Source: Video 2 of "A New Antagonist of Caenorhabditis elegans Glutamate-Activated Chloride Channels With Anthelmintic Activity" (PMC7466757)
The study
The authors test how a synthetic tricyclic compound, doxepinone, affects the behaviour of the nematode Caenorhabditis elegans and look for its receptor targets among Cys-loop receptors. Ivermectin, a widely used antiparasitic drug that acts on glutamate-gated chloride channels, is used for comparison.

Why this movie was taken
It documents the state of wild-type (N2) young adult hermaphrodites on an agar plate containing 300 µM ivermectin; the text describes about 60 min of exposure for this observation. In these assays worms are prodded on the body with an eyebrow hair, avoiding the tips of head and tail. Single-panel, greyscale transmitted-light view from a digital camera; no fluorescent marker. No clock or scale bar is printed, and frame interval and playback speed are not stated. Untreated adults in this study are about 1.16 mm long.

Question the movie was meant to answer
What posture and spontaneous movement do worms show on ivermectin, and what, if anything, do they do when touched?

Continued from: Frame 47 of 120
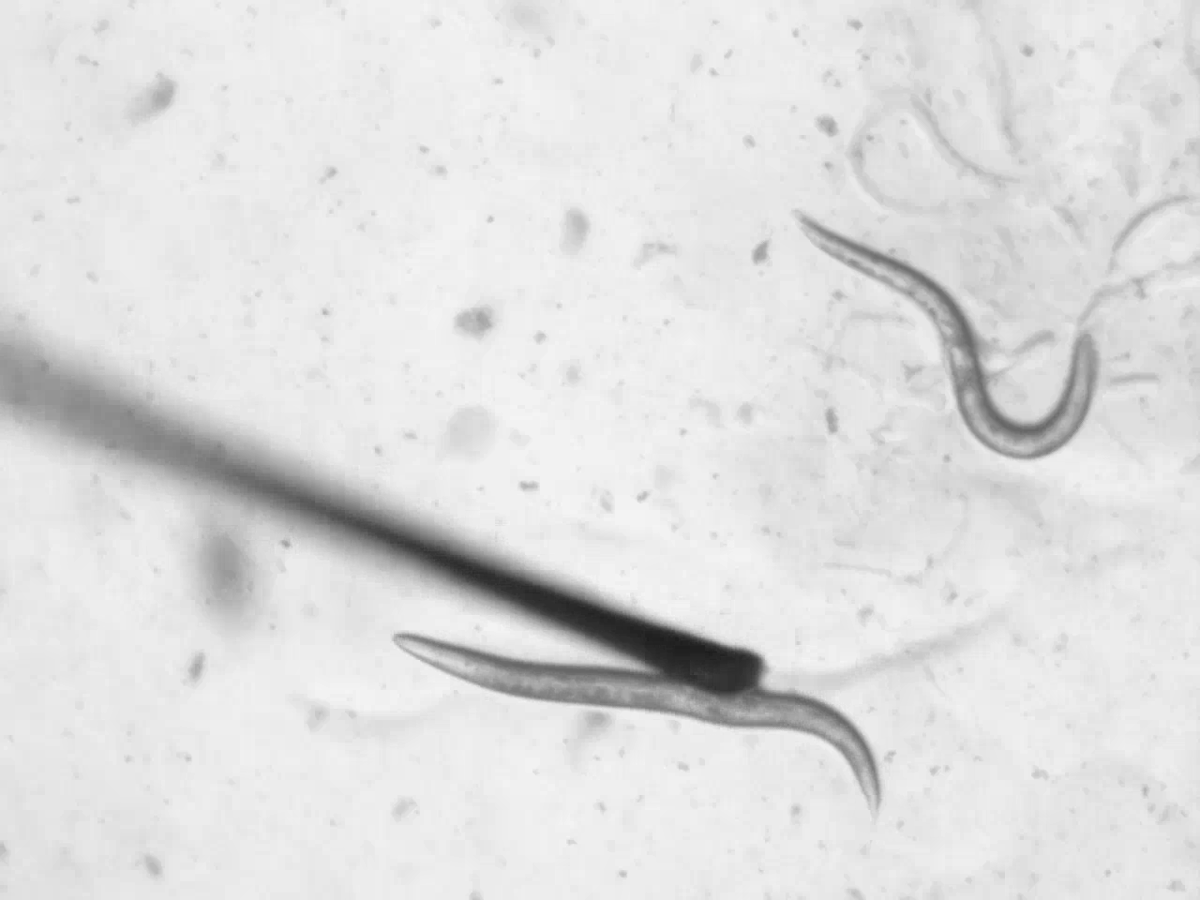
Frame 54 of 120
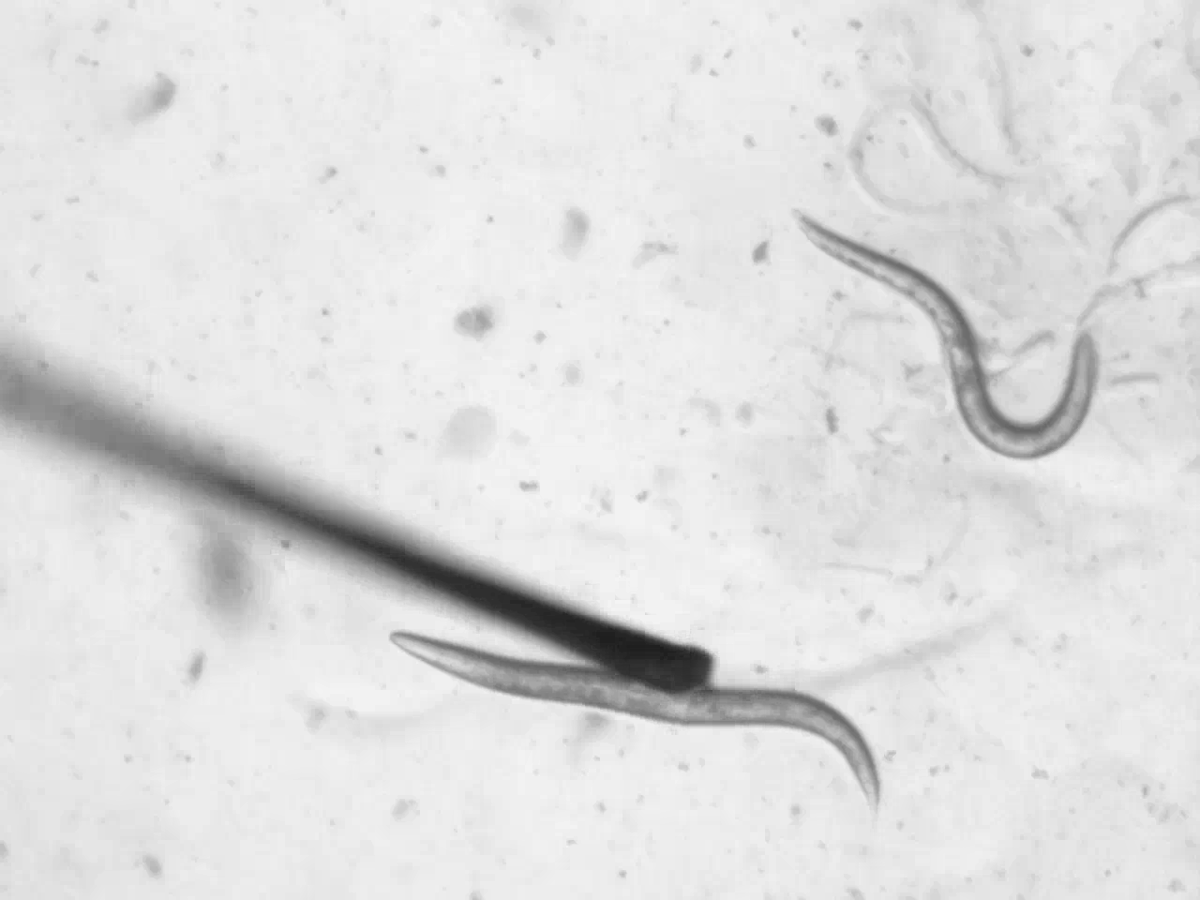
The S-shaped worm gives no visible escape response as the hair keeps pressing and sliding. When the hair shifts only slightly, both ends stay almost where they were. When it then slides farther toward the probable head, the local kink and far-wall bulge follow the contact point, but each end shifts headward by less than 1% of body length. The hair mostly slips along the cuticle this time, with little dragging, and no bend spreads from the contact.

In other work, touch-receptor currents adapt during steady indentation but respond again to changing deformation (PMC6692131), so a hair sliding over fresh cuticle should keep re-exciting the touch neurons. The contact is now close to midbody, probably near the forward limit of the PLM neurites, where touch drives escape less reliably. A later response is possible, because the slide has only just occurred. The result still fits ivermectin-induced silencing without locating the block. The untouched worm remains motionless.

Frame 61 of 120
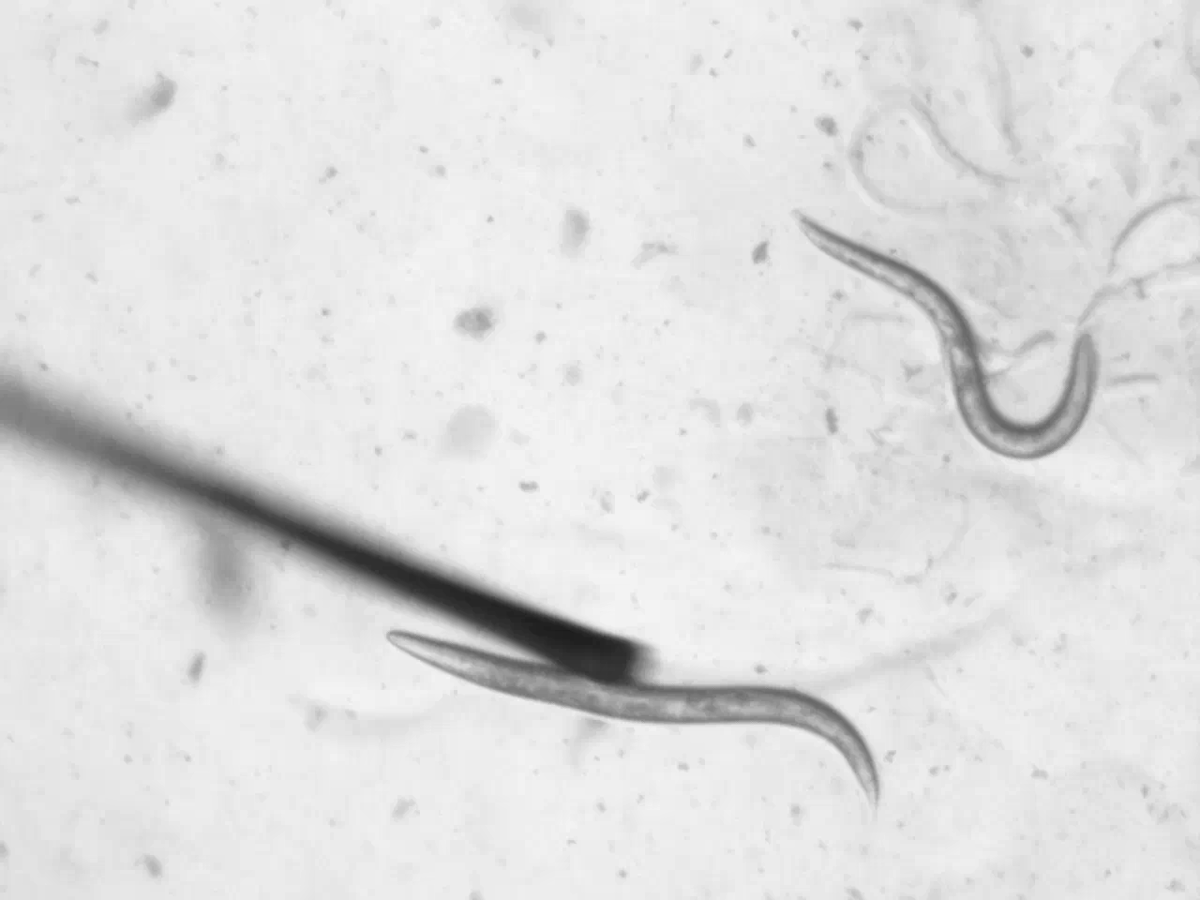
The S-shaped worm gives no delayed escape to the earlier slide: as the hair slides on toward the probable head, no bend starts. The head creeps forward by less than 1% of body length while the tail holds its place, which fits weak friction from the hair. Behind the contact the dented body wall springs back to a smooth contour, probably through cuticle elasticity and internal pressure, without needing muscle.

The hair has now passed midbody. If the head is correctly identified, it is near the ALM cell bodies, around the border between the anterior and posterior touch fields. Anterior touch should drive reversal through AVA and AVD, yet the small shift runs headward, so no reversal is visible. Opposing forward and backward commands can cancel near this border, so this is not yet a clean anterior test. The untouched worm remains motionless.

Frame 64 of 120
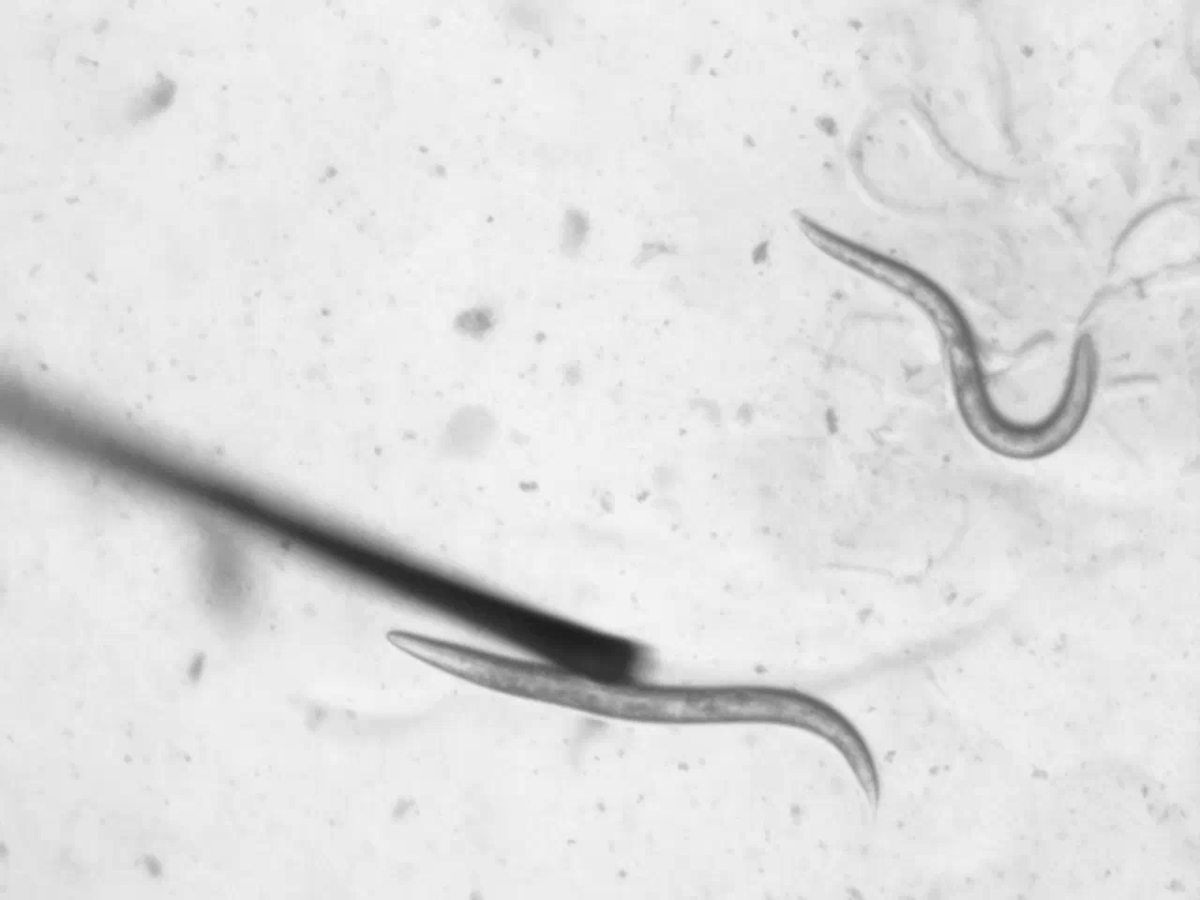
The S-shaped worm cannot be judged for a late response here, because these frames repeat essentially one picture, with the hair against the body just headward of midbody. Their stillness therefore adds no evidence for or against a reversal, and the same holds for the untouched worm.

What stands from the distinct pictures so far is that the head has moved only slightly headward, with the sliding hair, and has made no clear foraging sweep. Since foraging does not need touch, its absence hints that ivermectin's effect extends beyond the touch neurons to head motor circuits or their muscle.

In other work, ivermectin sensitivity also depends on the gap-junction innexins UNC-7 and UNC-9, leading to the proposal that hyperpolarisation spreads from cells carrying the chloride channels into coupled neurons. Such spread could explain a body-wide loss of coordinated movement here, but these frames cannot test it.

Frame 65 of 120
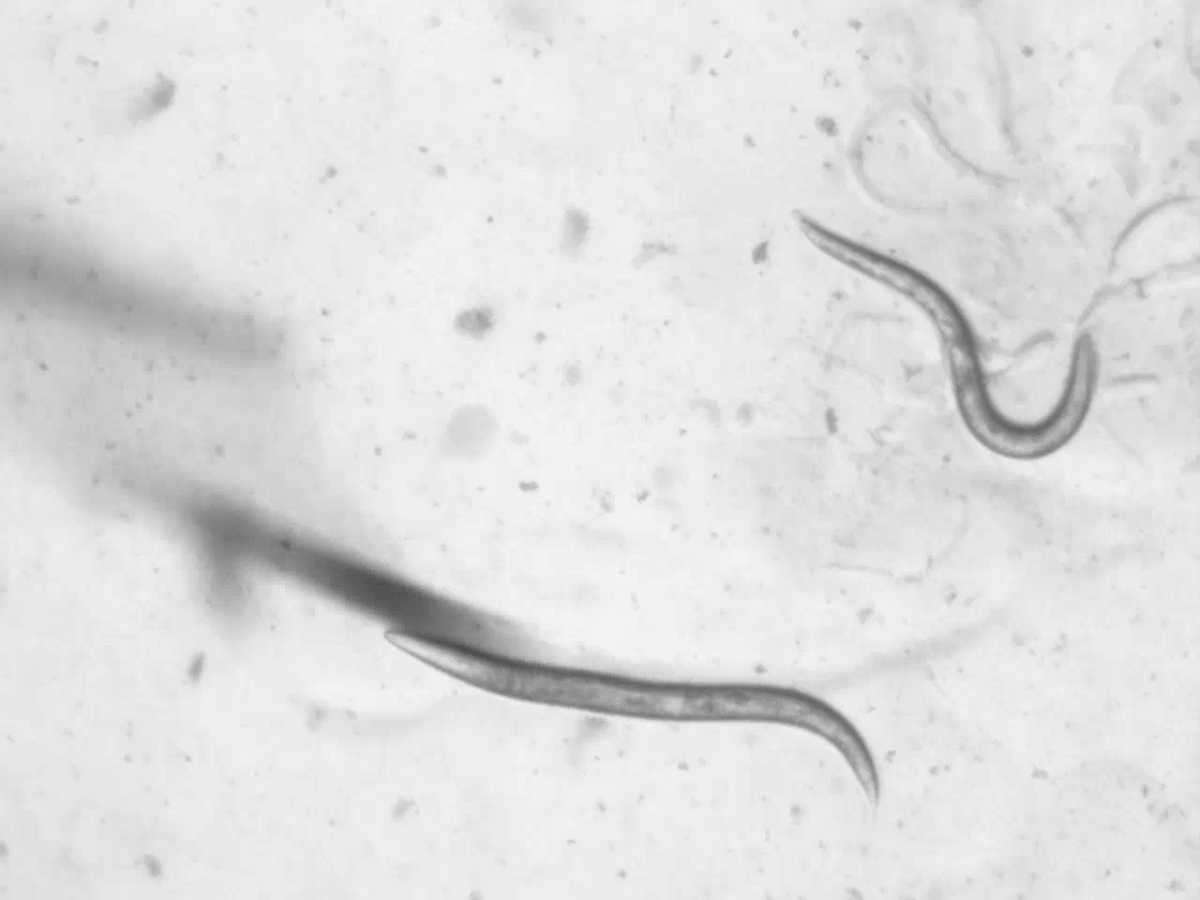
The S-shaped worm is being released from the touch and shows no immediate reaction. As the hair lifts off the body just headward of midbody, the body wall there relaxes into a smooth, gentle curve, while both ends keep essentially their places and no bend starts. The hair appears twice because it moved during exposure or frames were blended, so its path past the head, and any brush against it, cannot be read. The quick return of the contour fits elastic cuticle and internal pressure, with no need for muscle contraction.

Release is itself a stimulus: in other work MEC-4 currents also fire when indentation ends, so the touch neurons may have just received a fresh signal. An untreated worm could still take a moment to react, and only one frame has passed, so this is not yet a failed release response. With the hair off, later movement would be easier to attribute to the worm itself. The untouched worm remains motionless.

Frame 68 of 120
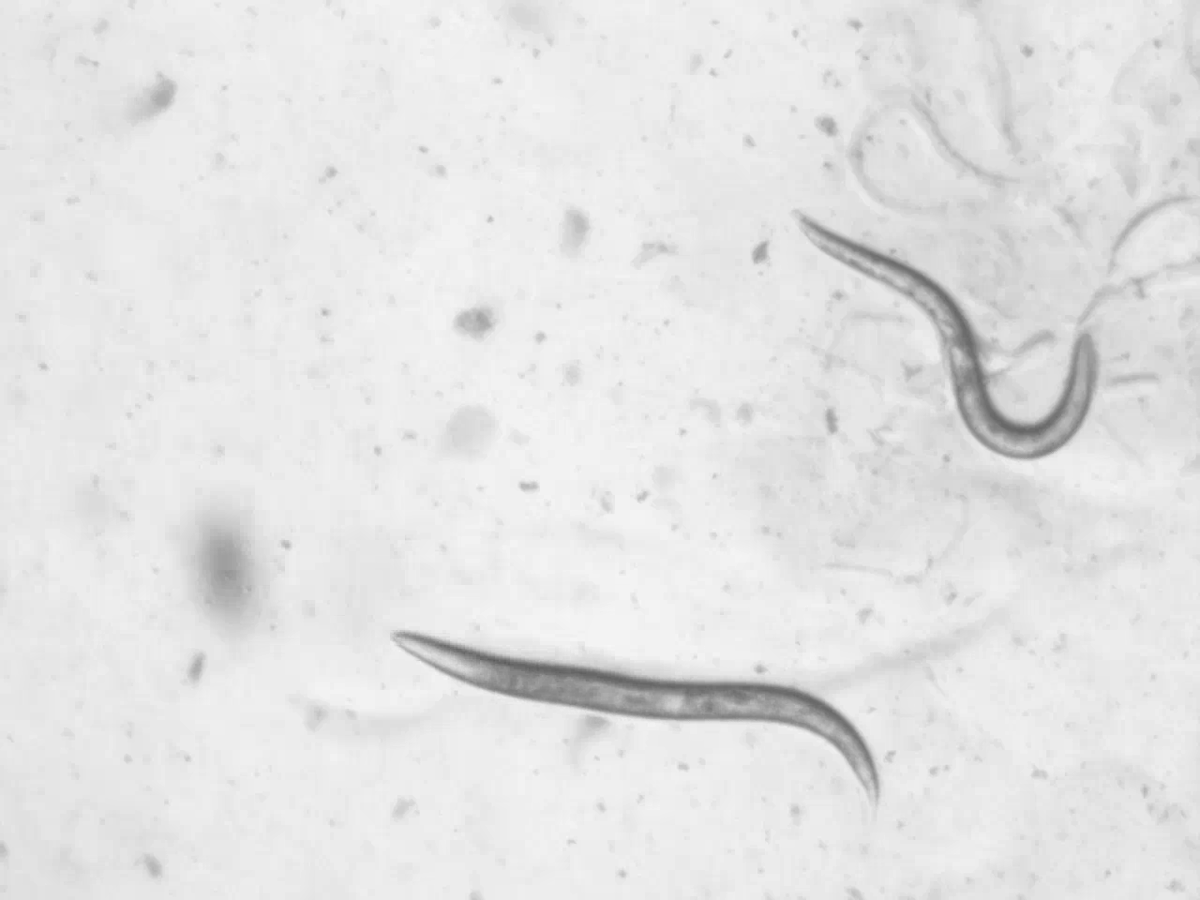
The S-shaped worm has been fully released, and its probable head begins to draw back along the body axis, by about 1% of body length, while the tail stays put and no bend forms. Backward is the direction an anterior-touch reversal would take, but a real reversal would send a wave along the body and carry the tail with it. The head is still headward of where it lay before the touch, so elastic recoil of cuticle and pressurised body that the sliding hair had carried headward could explain the shift. The start of a muscle contraction would look the same over so short a step.

Lifting the hair also ends a sustained indentation, which in other work excites MEC-4 touch neurons again. So far that signal, if it occurred, has produced no coordinated escape. Only one new picture separates release from this one, so a response may be just beginning. The untouched worm is still motionless.

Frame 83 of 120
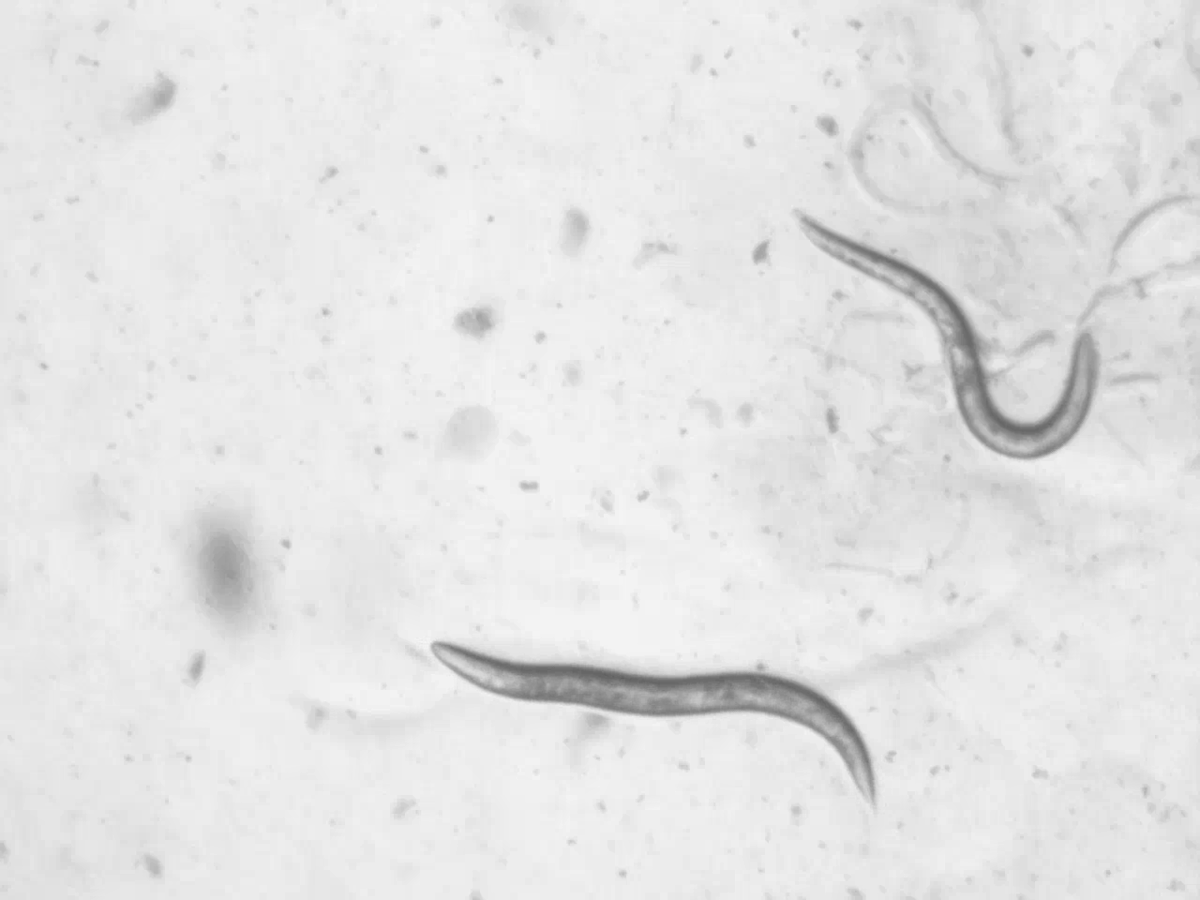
The S-shaped worm contracts its body-wall muscle: with the hair away, it shortens by about 8% in one quick, decelerating movement that starts right after release. The probable head draws back by roughly 6–7% of body length, the tail is pulled headward by about 1%, and front and rear halves both shorten, so the contraction runs along the whole body. The shallow bends deepen slightly, but no wave travels and the worm does not crawl away. By the end of the interval the head is holding while the tail has begun to slide back out, so the worm is already re-lengthening slightly.

Elastic recoil cannot explain this alone. At its shortest the worm is about 10% shorter than before it was touched, and the head lies well behind its pre-touch place, whereas recoil would return each end only to rest. Some signal from touch or release therefore probably still reaches muscle, although direct excitation of muscle by the prod is not excluded.

In the companion movie, a doxepinone-treated worm prodded in a similar way shortens by about 6%, a response its legend describes as contraction of body muscles. In other work, touched worms lacking GABA signalling shorten because both sides contract together, and ivermectin inhibits muscle GABA receptors (PMC3990606); whether that applies here is a guess. The untouched worm remains motionless.

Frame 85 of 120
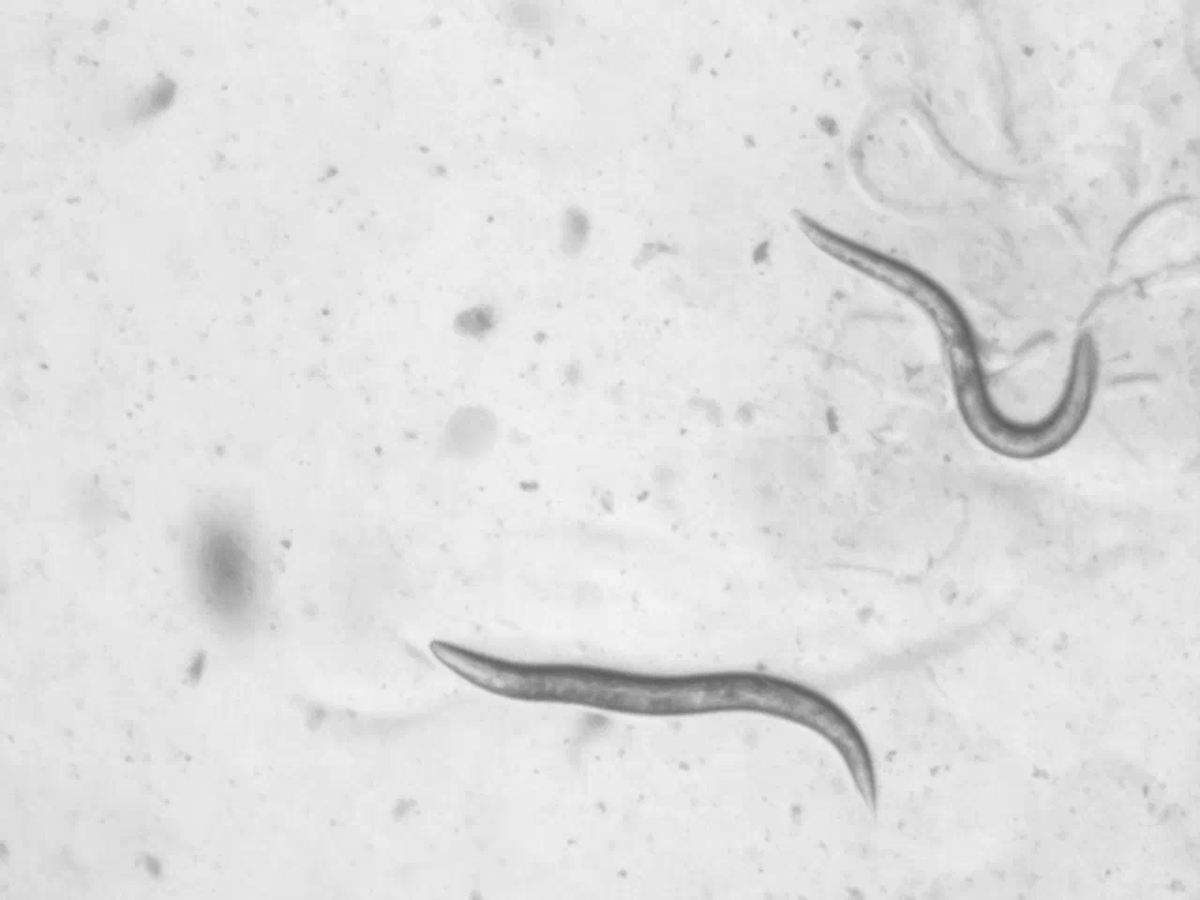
The S-shaped worm's tail keeps sliding backward very slightly, with the hair still away, by a little under 1% of body length. The probable head holds its withdrawn position and the bends keep nearly the same shape, so no wave is travelling and the worm is not crawling.

This continues the outward slide of the tail that began just after the worm was shortest, so the body is probably re-lengthening as muscle tension fades, with internal pressure and cuticle pushing the tail out along its own curve. A feeble reversal finally reaching the rear would also move the tail backward, but it should carry the head back too, and the head no longer withdraws.

So ivermectin has left the worm able to contract after a prod but not to turn that contraction into coordinated escape. The untouched worm, still motionless, gives no sign of spontaneous movement.

